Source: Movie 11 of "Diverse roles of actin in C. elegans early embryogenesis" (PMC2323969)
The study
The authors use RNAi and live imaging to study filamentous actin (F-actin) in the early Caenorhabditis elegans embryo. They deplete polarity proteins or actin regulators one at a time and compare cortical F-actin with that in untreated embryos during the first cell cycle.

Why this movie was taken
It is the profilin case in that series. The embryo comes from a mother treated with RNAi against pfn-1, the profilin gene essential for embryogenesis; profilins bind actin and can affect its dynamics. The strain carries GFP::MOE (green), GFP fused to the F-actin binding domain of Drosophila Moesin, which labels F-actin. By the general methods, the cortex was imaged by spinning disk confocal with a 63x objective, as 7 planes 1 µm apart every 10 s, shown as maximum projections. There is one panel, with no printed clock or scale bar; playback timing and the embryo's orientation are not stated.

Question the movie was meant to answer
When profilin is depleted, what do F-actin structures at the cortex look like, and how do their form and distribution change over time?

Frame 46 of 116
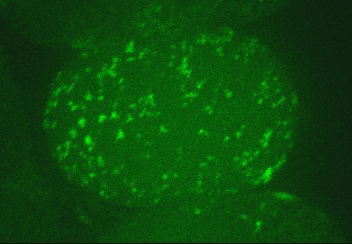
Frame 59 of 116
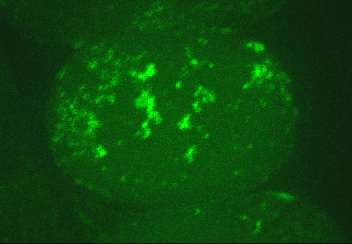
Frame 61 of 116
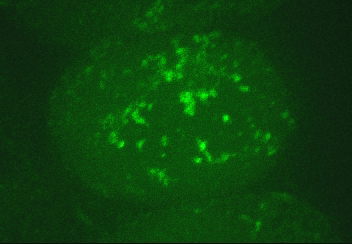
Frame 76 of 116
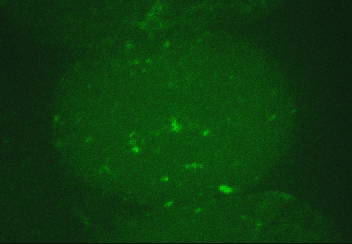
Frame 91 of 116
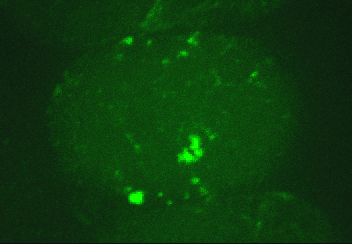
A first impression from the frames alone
F-actin clumps repeatedly arrange as small open loops around an F-actin-poor centre. Seen: a closed, lacy loop at frame 40, a small loop at the flank around frame 63, a loop with one thick side at frame 66, a broken arc at frame 83 and the large open loop at frame 102. They differ in size and place. The notes treat them one at a time and explain only closure. Known: RhoA and F-actin can act as an excitable system with delayed inhibition, and such systems can make ring-shaped waves. Inference: without profilin, assembly may spread outward and leave a refractory centre. Alternatively, a disc-shaped patch may tear open under myosin tension. Chance alignment of clumps is a real competitor, especially for the fainter loops.

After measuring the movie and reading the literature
One actin ring collapses; smaller loops resemble chance
In one profilin-depleted worm embryo a single bright actin ring shrinks into a lump, as the authors already noted, while the four other loops listed are at most borderline against randomly scattered clumps and loops in general do not grow outward more often than they shrink.

What could not be tested comes first. The reader's idea, that actin assembly spreads outward from a spot and leaves a refractory centre, needs RhoA, myosin and F-actin imaged every 1-2 seconds in several embryos. Here there is one embryo, one F-actin label and 10-second sampling (Methods). Two weaker tests were possible, and neither supports the idea.

First, are the loops more than chance? Of the five named, one is clear (frame 102), one borderline (frame 83), and three (40, 63, 66) do not beat shuffled clumps when all sizes are considered. Frame 40's lacy loop is low at its own small size but is best seen in one frame. Over the movie, 25 of 116 frames score at some size, about what chance would give, with a modest late excess. The test has limited power: the known ring passes in frames 101 and 102 (p=0.012 and 0.025, or 0.038 and 0.05 with clusters preserved) but not in frame 103. A brightness step at frames 60-61 also weakens the frame 63-66 patterns.

Second, do loops grow? Of 59 ring-like arrangements detected in frames 37-102, 49 had a match in the next frame: 16 larger, 14 the same, 19 smaller. This favours neither outward spread nor general inward closure. The one clear ring does close: median radius 35.5 to 18 px between frames 101 and 102, then a solid blob by frames 105-106. Its clump signal rose about 2.5-fold from frame 100 to 102, so new assembly or movement into focus contributes; saturation limits that number.

In the untreated, nmy-2, arx-1 and cdc-42 movies, 0 of 12 sampled frames each beat all 19 shuffles, and by eye none showed a comparable contracting ring. This is weak, because three of them have little bright F-actin. There is no second profilin movie.

The authors already describe, for this movie, "a striking ring-like formation" that "appears to contract into a single aggregate". Figure 3 shows foci and clumps but not that ring; Figure 4 gives only comet counts for pfn-1. Later work found large, irregular, rapidly moving contracting regions of myosin, and irregular RhoA foci, after pfn-1 RNAi (PMC5354522).

Seen: one ring, in one embryo, that closes. Inferred: contractile gathering of a fragmented cortex. Not supported: a repeated class of outward-growing loops. What is new is measurement only.

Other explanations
1. Expanding excitable wave with refractory centre, about 7%. For: 16 of 49 matched arrangements grew; two blobs at frame 100 are replaced by a much larger ring at 101, so fast opening could be missed. Against: 19 of 49 shrank, the clear ring shrinks, and no loop was followed growing from a spot. The deciding test (RhoA and F-actin every 1-2 s) cannot be run here.
2. Disc tearing open under tension, about 5%. Against: frames 98-100 show two compact blobs, not a filled disc.
3. Aborted cytokinetic-type ring, about 10%, for frames 101-103 only. For: the authors place the activity in mitosis. Against: no furrow; no spindle marker to time it.
4. Focus or projection change as the main cause, about 8%: 7-um projection and the frame 60-61 step; it hardly explains three consecutive frames of closure.
5. Unresolved or mixed, about 5%.
Chance alignment by loop: about 85% for frames 63 and 66, 55% for 40, 40% for 82-84, 5% for 101-103.

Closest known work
Nearest: PMC2323969 (source; passages opened) reports the same ring and its contraction in this same movie. It does not discuss repeated small loops.
PMC5354522 (passages opened): pfn-1 RNAi zygotes, large irregular fast contracting regions of myosin and irregular RhoA foci. Same gene and stage; different reporters; no rings in the passages read.
PMC6226289 (passages opened): pfn-1 RNAi gives fast flow with rapid direction changes and, within its cluster, lower foci density. No ring shapes found in the passages.
PMC9678364 (passages opened): simulations and T cells; low treadmilling or high myosin collapses actin rings into clusters. Different system.
PMC7279410 (passages opened): review, no loops found.
PMC9000090 (only the abstract opening): excitable cortex model with pulses and waves.
Left as new: only measurements (ring radius, shuffle tests, grow/shrink counts), no new phenomenon.

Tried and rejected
First shuffle test timed out with no output and had a misplaced mask; rebuilt at half resolution. Ray tracking of the frame 61-68 and 79-86 patterns locked onto different gaps, so no radius trend is claimed for them. My first submission called the known ring a positive control; corrected: it passes in frames 101 and 102 but not 103 on the stricter maximum test, so the test has limited power. My suggestion of inward closing as a general rule was dropped: 16 larger against 19 smaller of 49. The grow/shrink counts match by position only and do not establish identity. Cannot be run here: 1-2 s imaging, RhoA or myosin labels, more pfn-1 embryos.

